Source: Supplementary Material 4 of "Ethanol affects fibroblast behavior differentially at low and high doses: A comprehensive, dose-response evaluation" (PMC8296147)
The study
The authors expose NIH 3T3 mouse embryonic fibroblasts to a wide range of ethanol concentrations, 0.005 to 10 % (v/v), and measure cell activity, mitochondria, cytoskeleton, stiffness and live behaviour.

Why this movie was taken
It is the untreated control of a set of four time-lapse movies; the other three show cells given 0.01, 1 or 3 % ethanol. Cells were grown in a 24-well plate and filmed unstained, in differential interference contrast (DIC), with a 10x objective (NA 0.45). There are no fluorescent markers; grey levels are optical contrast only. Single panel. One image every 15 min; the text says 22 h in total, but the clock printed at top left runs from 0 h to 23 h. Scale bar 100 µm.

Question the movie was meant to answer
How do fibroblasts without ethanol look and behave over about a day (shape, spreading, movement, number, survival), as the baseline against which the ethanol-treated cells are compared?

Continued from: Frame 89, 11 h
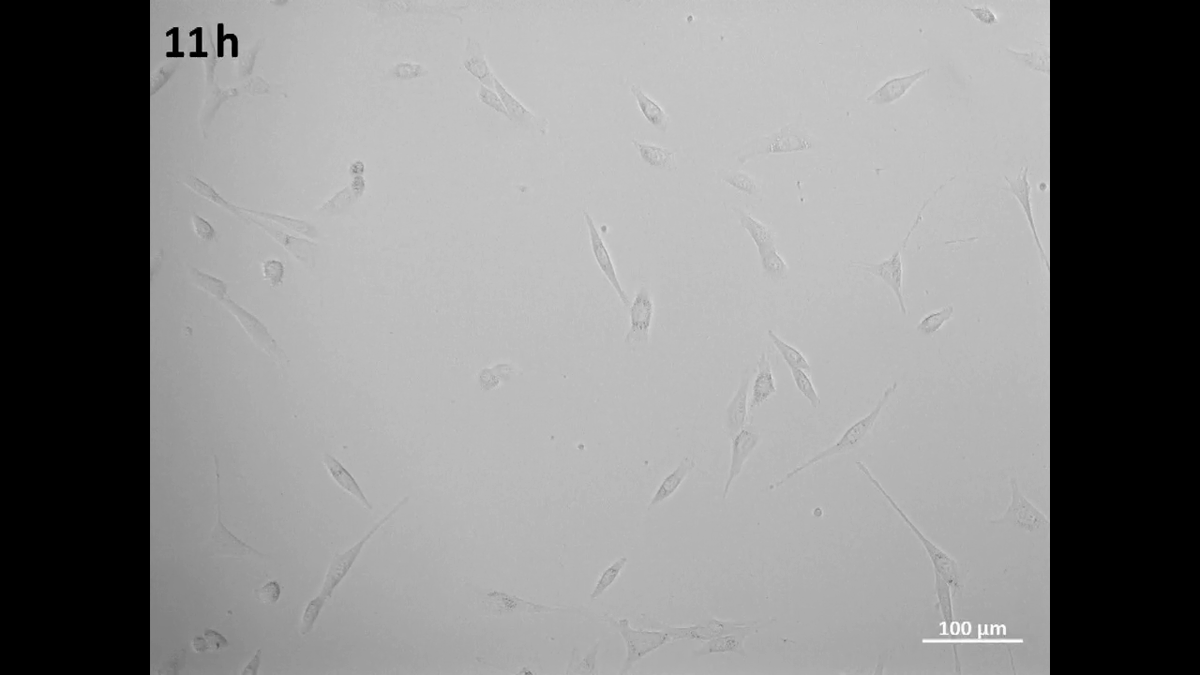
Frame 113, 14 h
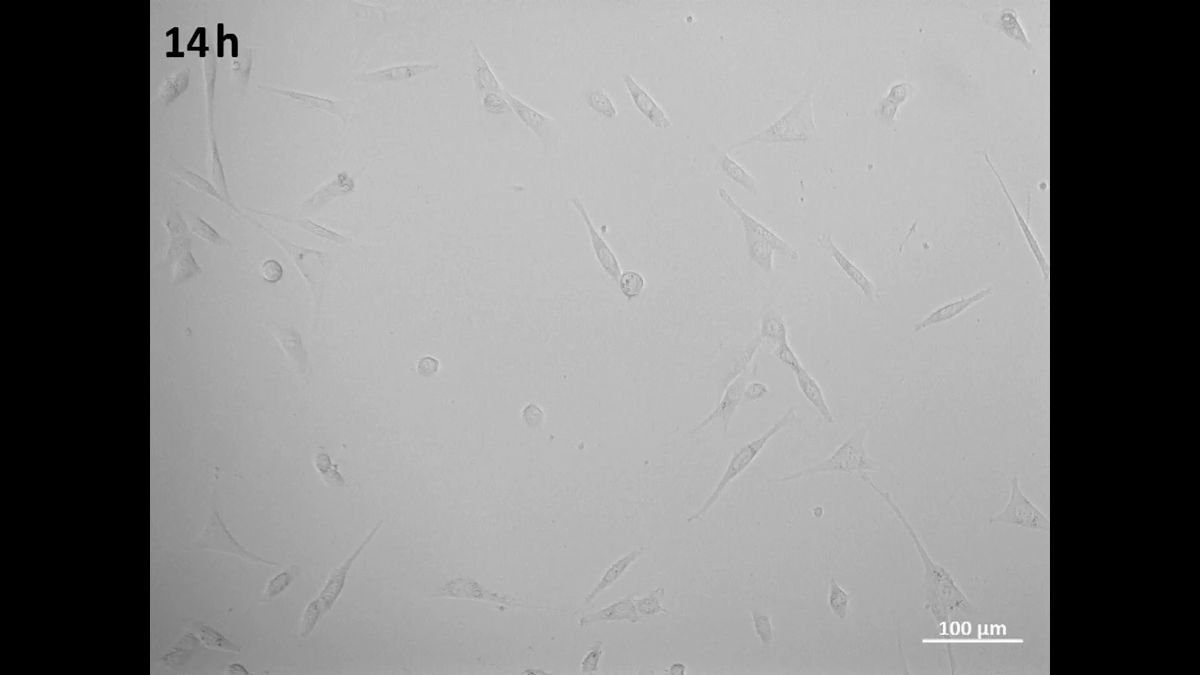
Division continues, with exceptions to the round-split-flatten pattern. At the upper right, the lower left and in the central trio, fibroblasts round, cleave and leave compact daughters, each going from sphere to split in roughly an hour or less. Cells in the lower cluster round or turn ragged, then disperse, consistent with another division.

The central daughters that had begun flattening part to over 100 µm, then both round up again. A second mitosis within hours is implausible, so they have probably lost adhesion; recovery or death will tell. Near the left edge, the ragged sphere first turned tapered, but for the last hour it has been a bright, smooth sphere, so slow mitotic entry is now likely although no cleft shows. A granular central cell lying against a spindle's tip has also just become a sphere. The unsplit left-edge neighbour has elongated, so it recovered. At the upper left, the granular pair has shrunk and darkened and now clings to the edge of the cell that crawled up to it, making injury likelier than slow spreading.

The branched cell at the right has become a spindle and left its long strand on the substrate, where it breaks into shrinking remnants, as rear detachment predicts.

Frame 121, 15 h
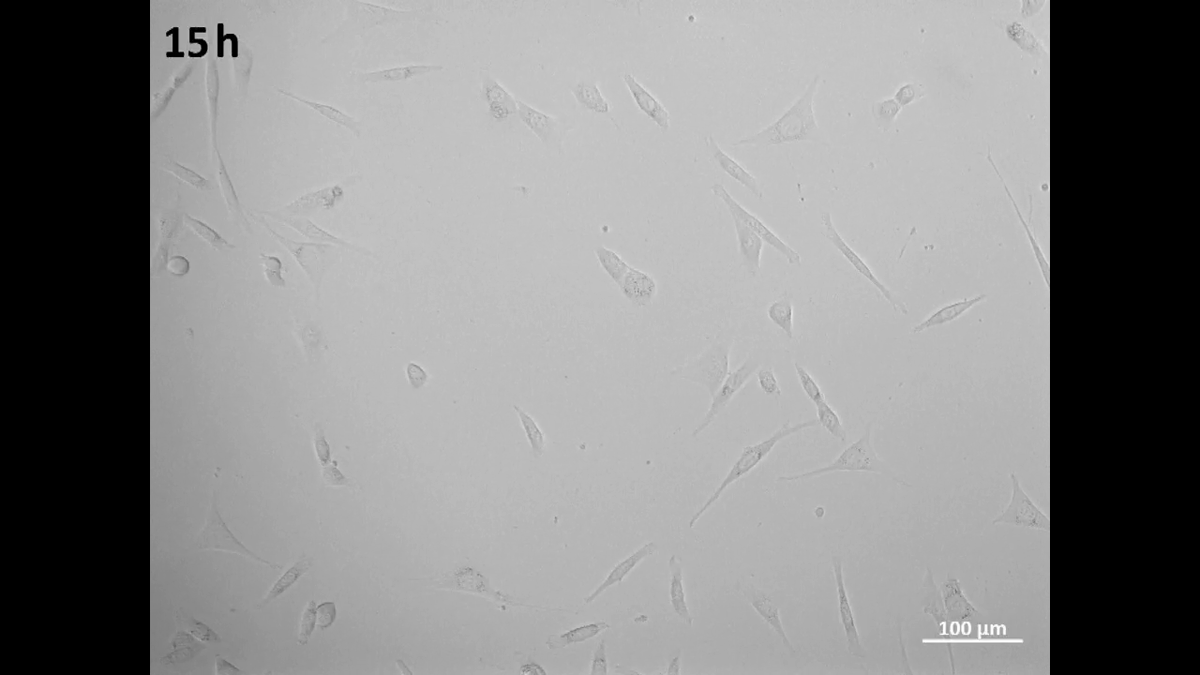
The fibroblasts are recovering adhesion as well as dividing, and this settles the two central daughters that had rounded again. One stretches into a spindle and the other becomes a pointed oval, so both are alive; the rounding was a temporary loss of spreading, not death or a second mitosis.

Near the left edge, the smooth sphere that had earlier alternated between ragged and tapered blebs violently, cleaves, and within the hour its lower daughter is flattening while the upper stays round. Its long unsettled phase therefore ended in mitosis. A spread neighbour beside it has now rounded, probably entering mitosis.

In the centre, the granular sphere beside a spindle is also cleaved into two clear lobes within a quarter of an hour. The lobes then flatten against each other so closely that by the end they look like one broad cell, so the division would be missed by anyone who saw only the start and finish. The spindle beside it shortens abruptly.

At the lower right, a cell pulls in a process over 100 µm long within the hour and its body becomes ragged, as released adhesions and myosin tension would produce. The granular clump at the upper left still has not spread, so injury remains possible.

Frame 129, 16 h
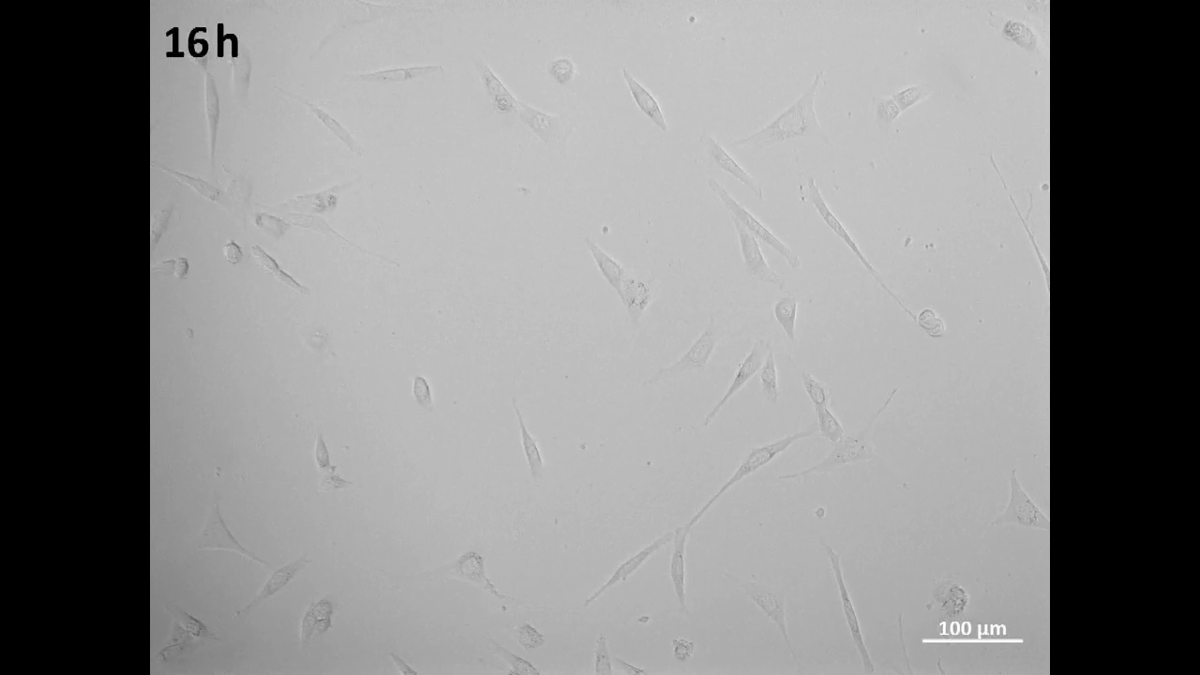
Mitosis and re-spreading still run in parallel without ethanol. At the right, a spindle rounds up beside the tip of a long neighbour and a cleft already crosses the sphere, so it is in cytokinesis. The sphere near the left edge, which I took for mitotic entry, turns lobed and gains a flatter part beside it, consistent with division though cut off by the field edge. The uneven daughters next to it both flatten into slender cells, still end to end, so the slower one was only delayed in rebuilding adhesions.

Another spindle there collapses into a ragged sphere, and a tapered cell near the top also rounds up; either could be mitotic or just losing grip. The lower-right cell that pulled in its long process has gone through a smooth sphere within half an hour and is now granular and lobed, so mitosis has become likelier than injury.

A broad, flat cell in that left group retracts its extensions and contracts to an oval about 40 µm away, probably by myosin-driven release of weaker adhesions. The two recovering central cells lengthen further. The upper-left granular clump persists and remains undecided.

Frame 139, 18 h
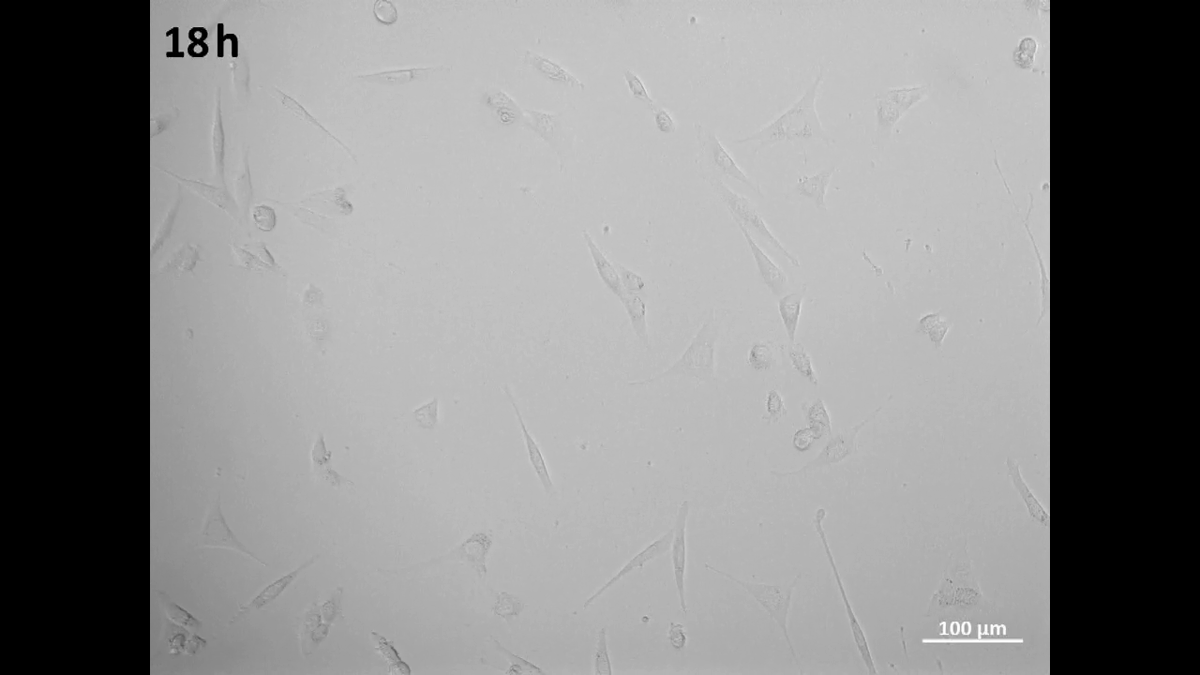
Mitosis, loss of grip and re-spreading now separate clearly, because several undecided cells show their fate. At the right, the sphere with the cleft has become two daughters, already flattening while they overlap. Near the top, a tapered fibroblast rounds, blebs and splits within about an hour, and one daughter is already a spindle, still tethered to its compact sister by a thin bridge. At the upper right, another becomes a smooth sphere, then two lobes. Right of centre, a long cell pulls in its process of over 100 µm, rounds, and becomes a lobed pair, probably daughters. The lobed lower-right cell has spread into two granular bodies with a line between them, so it most likely divided and was not injured.

Other rounding is reversible: the sphere near the top, undecided last time, flattens into a spindle without splitting.

The end-to-end sisters near the left edge stretch to a thin waist and part, possibly as traction breaks a remaining bridge. The ragged sphere beside them flattens unsplit, while a neighbour rounds, perhaps entering mitosis. The long spindle at the right contracts toward one end, leaving broken strands that are probably membrane held by old adhesions. The upper-left granular clump remains unresolved.

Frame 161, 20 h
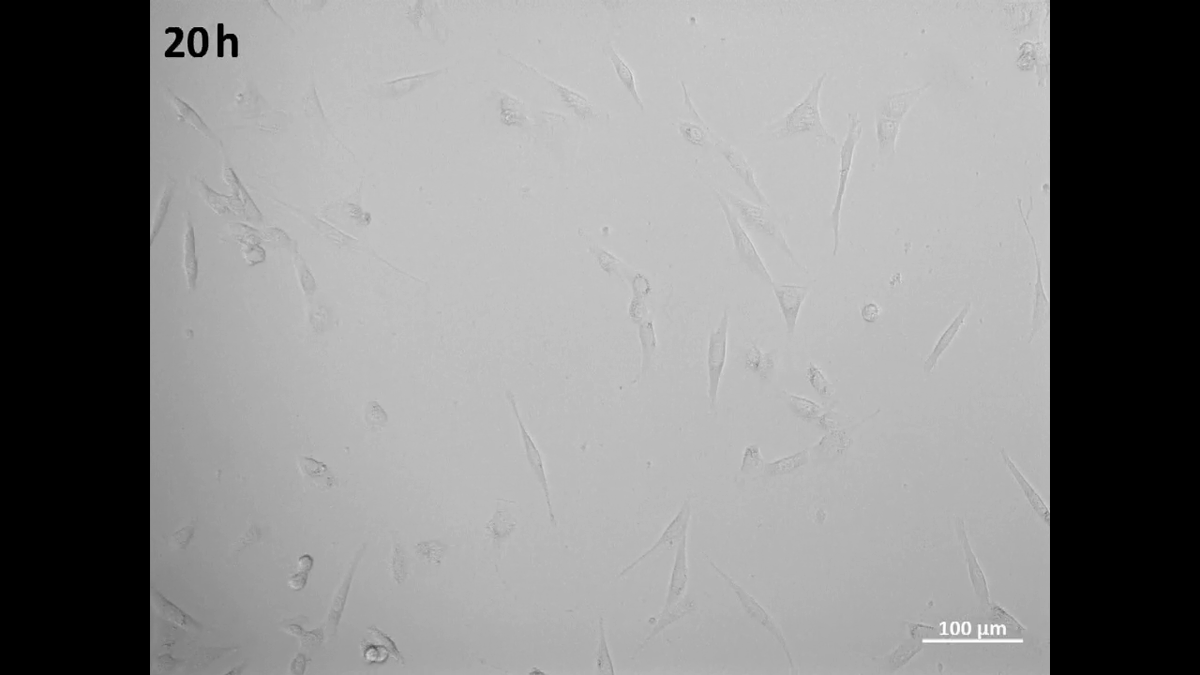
Three fibroblasts at the lower left enter mitosis in quick succession, giving the clearest timing of the cycle's final steps so far. The thin triangular cell rounds within about half an hour, turns ragged and leaves two small flat cells. Its tailed neighbour draws in its process, becomes a sphere and cleaves, and its lobed, blebbing daughters flatten within roughly an hour. The spindle below rounds last, and its daughters still touch. Losing the broad attachment probably lets cortical tension make the sphere; as the furrow finishes and integrin grip returns, the daughters spread. Shared timing could be chance or partial synchrony from plating, since other cells divide too: the sphere near the left edge cleaves, one right of centre rounds and splits, and the central spindle cleaves while still elongated, so full rounding is not required.

Near the top, the thin bridge between the sisters gives way and both turn compact, as if each had been held stretched by the other. One sends out a process within about three quarters of an hour; the other stays round for roughly an hour more, so spreading speed differs even between sisters. The lobed pair right of centre has re-spread, supporting division.

At the right, the overlapping daughters part: one becomes a spindle, while the other rounds, briefly flattens and rounds again, a loss of grip in a newly divided cell. Without dividing, a broad cell right of centre narrows into a spindle, as side retraction would produce.

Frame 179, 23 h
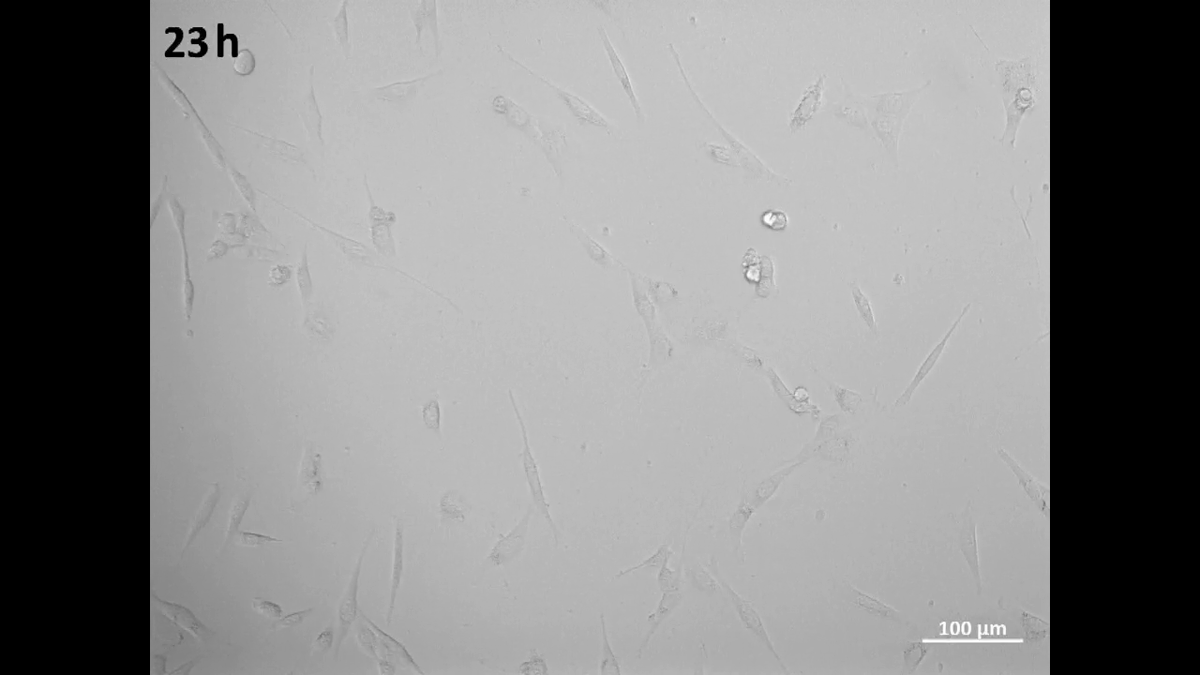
The fibroblasts are still cycling at 23 h, now with a run of divisions right of centre. A triangular cell rounds and cleaves within about half an hour, and a nearby spindle rounds, becomes lobed and flattens into faint, broad spread material, its daughters. Three more follow in the last three quarters of an hour. A flat cell retracts to a sphere, blebs and becomes two bright lobes; the spindle just below it rounds against the triangular cell's still-compact daughters and is now ragged, probably in cytokinesis; and a third, farther down, rounds and is dividing as the film ends. The bright, lobed bodies were thus spread cells within the hour, so they are mitotic and not debris. Near the lower edge a member of the V-shaped pair rounds, splits and is already ragged-edged as it re-spreads. The touching lower-left daughters stretch to a thin bridge and part; one becomes a slender spindle while the other stays compact.

Rounding without division also recurs: an isolated oval cell on the left stays round for over an hour, then narrows unsplit. The round daughter at the right flattens into a short spindle, so it was viable. A granular cell below the isolated oval stays ragged and may be injured. At the upper left, the two shrunken, dark bodies still ride on their neighbour sixteen hours after they formed, so they have probably died.

Cells have nearly doubled, to roughly 85 from about 45, mostly spread, with ample free substrate, so crowding probably still limits little: an actively proliferating, motile baseline.

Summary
NIH 3T3 fibroblasts use one adhesion-cytoskeleton system both to crawl and to divide. In other work, actin pushes the edge out, integrins hold it, and myosin pulls in the rear. Before mitosis the cell dismantles its integrin adhesions and rounds (PMC9106588), and its daughters must then rebuild grip.

At 0 h roughly 45 cells, many compact or round, shared wide free substrate. Within the first hour several had extended points or tapered, and the first sphere had cleaved. From 2 to 5 h more spheres split and their daughters flattened into spindles, while a long-tailed cell advanced, tore its tail and reversed. Around 8 h most cells were spindle-shaped or tapered, and daughters were dispersing. Rounding, cleavage and re-spreading then recurred to the end, at least thirty times in all, including three mitoses close together at the lower left by 20 h and a run of five right of centre in the last two hours. Some rounded cells flattened again without splitting. By 23 h (22.25 h of filming; the clock rounds up) roughly 85 cells were in view, mostly spread, with a few still in division and a few granular bodies.

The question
The movie answers this clearly for shape, movement and division, and fairly well for number, but only partly for survival. Untreated fibroblasts spread from mixed compact forms (0–1 h) into thin spindles and triangles (8 h, 15 h). They crawl tens of micrometres with tail retraction or tearing (2–5 h), and round, cleave and flatten again throughout. Sphere to cleft usually takes an hour or less, and daughters flatten within about one to three hours. Numbers rise from about 45 to 85 by eye, and the area covered by cells doubles from about 6 to 12 %, close to one doubling a day; migration across the field edges prevents an exact rate. Most cells look viable. The bright, lobed bodies at 23 h are dividing cells. The likeliest deaths are the two upper-left daughters that never re-spread, but without a viability marker this is not proven. One well also cannot show variation, and the comparison needs the ethanol movies.

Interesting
Rounding often reverses without division: two central daughters rounded at 14 h and were elongating at 15 h, and a daughter at the right rounded twice between 18 and 20 h. In other work, interphase cells that lose part of their adhesion round up actively by myosin contraction, much as mitotic cells do (PMC10165398). Conversely, one central spindle cleaved with little rounding (near 19 h). Scoring roundness as mitosis or death in ethanol would therefore mislead. I am sure of the reversal, not its cause. LifeAct and paxillin reporters with a nuclear marker would test it.

Sisters re-spread at different speeds. In the pair near the top both turned compact when their bridge broke, and the slower one lagged about an hour behind its sister (18–20 h). Unequal inheritance of adhesion or cortical material could explain this, as could chance or local substrate. I am confident of the lag, unsure of the mechanism. Tracking many pairs with integrin and actin reporters, on uniform fibronectin, would help.

Not every small round body is a dead cell. Torn tails shrink into specks a few micrometres wide (4–5 h, and at the right from 11 h), whereas the upper-left daughters, round since 6 h, shrank, darkened and stuck to a neighbour until the end. The first is clear; that the second is background death, perhaps with attempted engulfment, is a guess. Annexin V, propidium iodide and a histone reporter would separate them.

